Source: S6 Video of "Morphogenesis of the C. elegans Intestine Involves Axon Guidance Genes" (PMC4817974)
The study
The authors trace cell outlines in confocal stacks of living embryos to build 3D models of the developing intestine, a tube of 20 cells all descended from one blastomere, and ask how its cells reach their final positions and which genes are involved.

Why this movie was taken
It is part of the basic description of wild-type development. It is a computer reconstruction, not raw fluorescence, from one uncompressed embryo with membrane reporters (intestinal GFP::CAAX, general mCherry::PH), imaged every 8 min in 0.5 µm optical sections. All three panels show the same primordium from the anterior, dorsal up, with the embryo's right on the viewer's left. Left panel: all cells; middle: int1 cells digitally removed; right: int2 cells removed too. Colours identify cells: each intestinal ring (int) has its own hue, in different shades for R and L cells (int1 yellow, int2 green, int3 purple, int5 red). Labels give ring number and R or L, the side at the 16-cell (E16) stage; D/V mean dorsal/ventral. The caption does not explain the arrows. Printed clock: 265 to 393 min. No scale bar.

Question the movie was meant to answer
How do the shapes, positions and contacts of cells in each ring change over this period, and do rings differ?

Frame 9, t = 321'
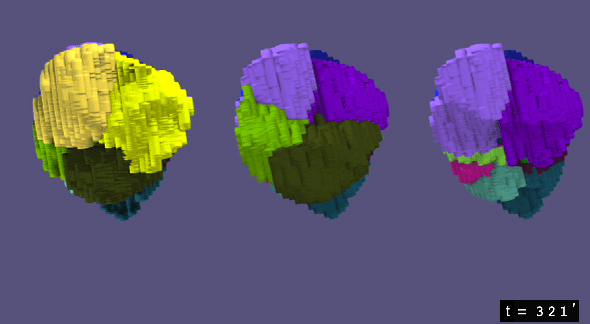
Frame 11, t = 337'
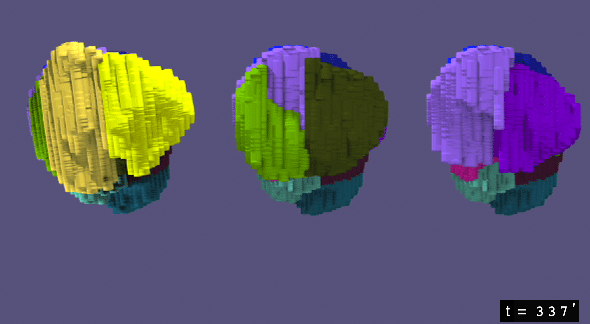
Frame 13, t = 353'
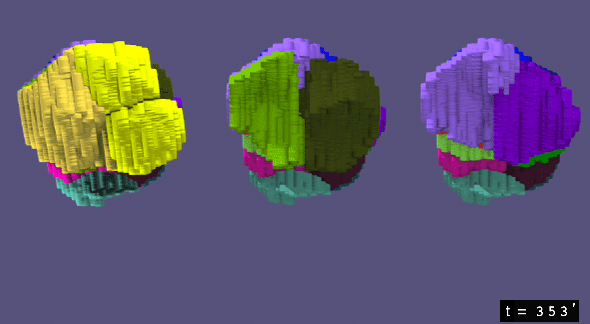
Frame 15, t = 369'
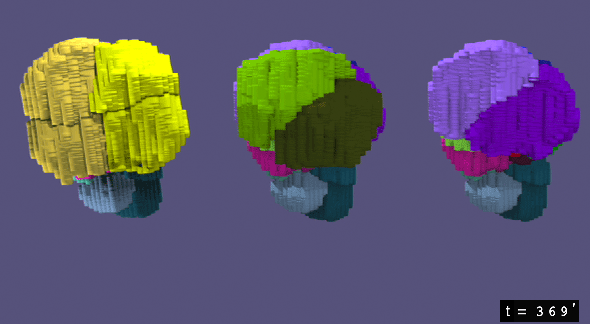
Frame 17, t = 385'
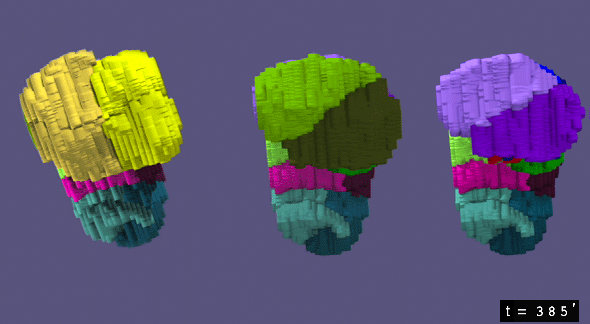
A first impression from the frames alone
The last four divisions follow a left-before-right and front-before-back order. Seen: int1L is divided by 345 min, int1R and int8L both by 361 min, and int8R by 369 min. The left cell leads at each end, and int1L leads int8L. Inference: two small timing biases could add, a left–right one and an anterior–posterior one, making diagonally opposite int1R and int8L nearly synchronous. Left–right Notch differences are a candidate cause. Chance in one embryo remains possible, and a companion movie shows int1R dividing earlier.

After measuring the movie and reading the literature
Last gut divisions: left-first order is not fixed
In the one modelled worm embryo the left gut cells divided before their right partners and the front cells before the back ones, but among eight imaged normal embryos the right front cell divided first in two and both front cells divided together in two, so left-first is not a rule.

The worm gut passes from 16 to 20 cells when four cells divide once more: the front pair (int1) and the back pair (int8). The first reader saw a left-before-right and front-before-back order and suggested two timing biases, with Notch as a candidate cause.

What could not be tested: no lin-12 mutant, handedness-reversed or finely timed nuclear data were available, so cause is untested, and int8 left-right order is known from one embryo.

The observation holds for this embryo. Left int1 is two bodies at 345 min; right int1 splits at 361 min. The seam measure confirms a lead but on its own only of one frame, since it barely registers the left split at 345 min. In S1 Video, another view of the same reconstruction, left int8 is single at 353 and double at 361 min, though possibly part hidden at 353. Right int8 is probably double at 369 min; the slate colour there lasts one time point and is a colouring slip.

Left-first does not hold as a rule. Printed figures of wild-type embryos mark int1 divisions. Over eight embryos, including this one, the left is first in four, the right in two (S1 Fig C and D) and both divide in the same frame in two. Among the six untied, p=0.69. S1B may be the reconstructed embryo, the embryos were not chosen at random, and they are seen in one plane at 8-min steps. A weak left bias is not excluded; left first is the commonest class, and the example images of asynchronous division in a 2021 eLife study show the left cell dividing. That study plots synchronous and asynchronous divisions in controls, so variable left-right timing is already in print.

Front before back was seen in two of two embryos and three of three same-side pairs: 16 and 8 min in the reconstruction, 24 min on the right in S4 Video. Two embryos are few, but the source says int8 and int9 are the last cells born and places int1 division earlier in Fig 2A. Fig 7A shows both right divisions finished by 337 min, so it is neutral on order.

Nothing read ties Notch to this timing; the source links it to packing and rotation. The coincidence of int1R and int8L is one time bin in one embryo.

Several source figures (3, 4, 6, 9-14, S2-S4) remain unopened because calls ran out. Verdict: a true description of one embryo; the left-right part does not generalise and the front-back part is in the source paper. Low interest.

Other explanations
1. Weak statistical left bias in int1 timing, about 18%. For: 4 of 6 untied embryos; both example images of asynchronous division in PMC8245128 (one control, one PAR-6-depleted, or two of each; the legend is ambiguous) show L dividing and R not. Against: p=0.69, 2 right-first embryos, 2 ties.
2. Fixed left-first programme, <3%. Against: S1C and S1D.
3. Notch sets the order, <5%, untested. The source links LIN-12 to packing and rotation; no passage I read links it to division time, and I found no division times for lin-12 mutants.
4. Tracing or colour error: <10% for int1 and int8L (two renderings agree, but both come from the same tracing), about 20% for the exact frame of int8R.
5. Two additive biases making int1R and int8L coincide, <5%: one 8-min bin in 1 embryo, and it needs a constant left-right lag, which is not seen.

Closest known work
Nearest: PMC4817974 (source, opened): same embryo and divisions; S1 Fig shows variable left-right order and the text says int8/9 are last born; left-right order is not discussed.
PMC8245128 (opened): same four cells as 'star cells'; synchronous versus asynchronous divisions plotted in controls (n=13) and PAR-6 depletion (n=14). Differs: the passages read do not score which side leads or compare front with back.
PMC4215990 (opened): later intestinal nuclear divisions and endocycles, not this question.
PMC4501849 (abstract only): asynchrony between sister cells; 1L and 1R are not sisters. PMC3764189 (listing only).
Left as new: only the tally of side order over 8 printed embryos, which shows no significant bias.

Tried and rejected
Counting separate yellow regions in S1 failed to split 1LD/1LV even after division, so it was not used. The seam measure missed the clear-by-eye int1L split at 345'. The 8L aspect ratio gave no clear division step. The slate colour at 369' was rejected as direct evidence of a new cell. S4's earlier 1R division was rejected as a contradiction because clock times vary and 1L is not shown. No per-embryo table of E16 division times was found in the searches.

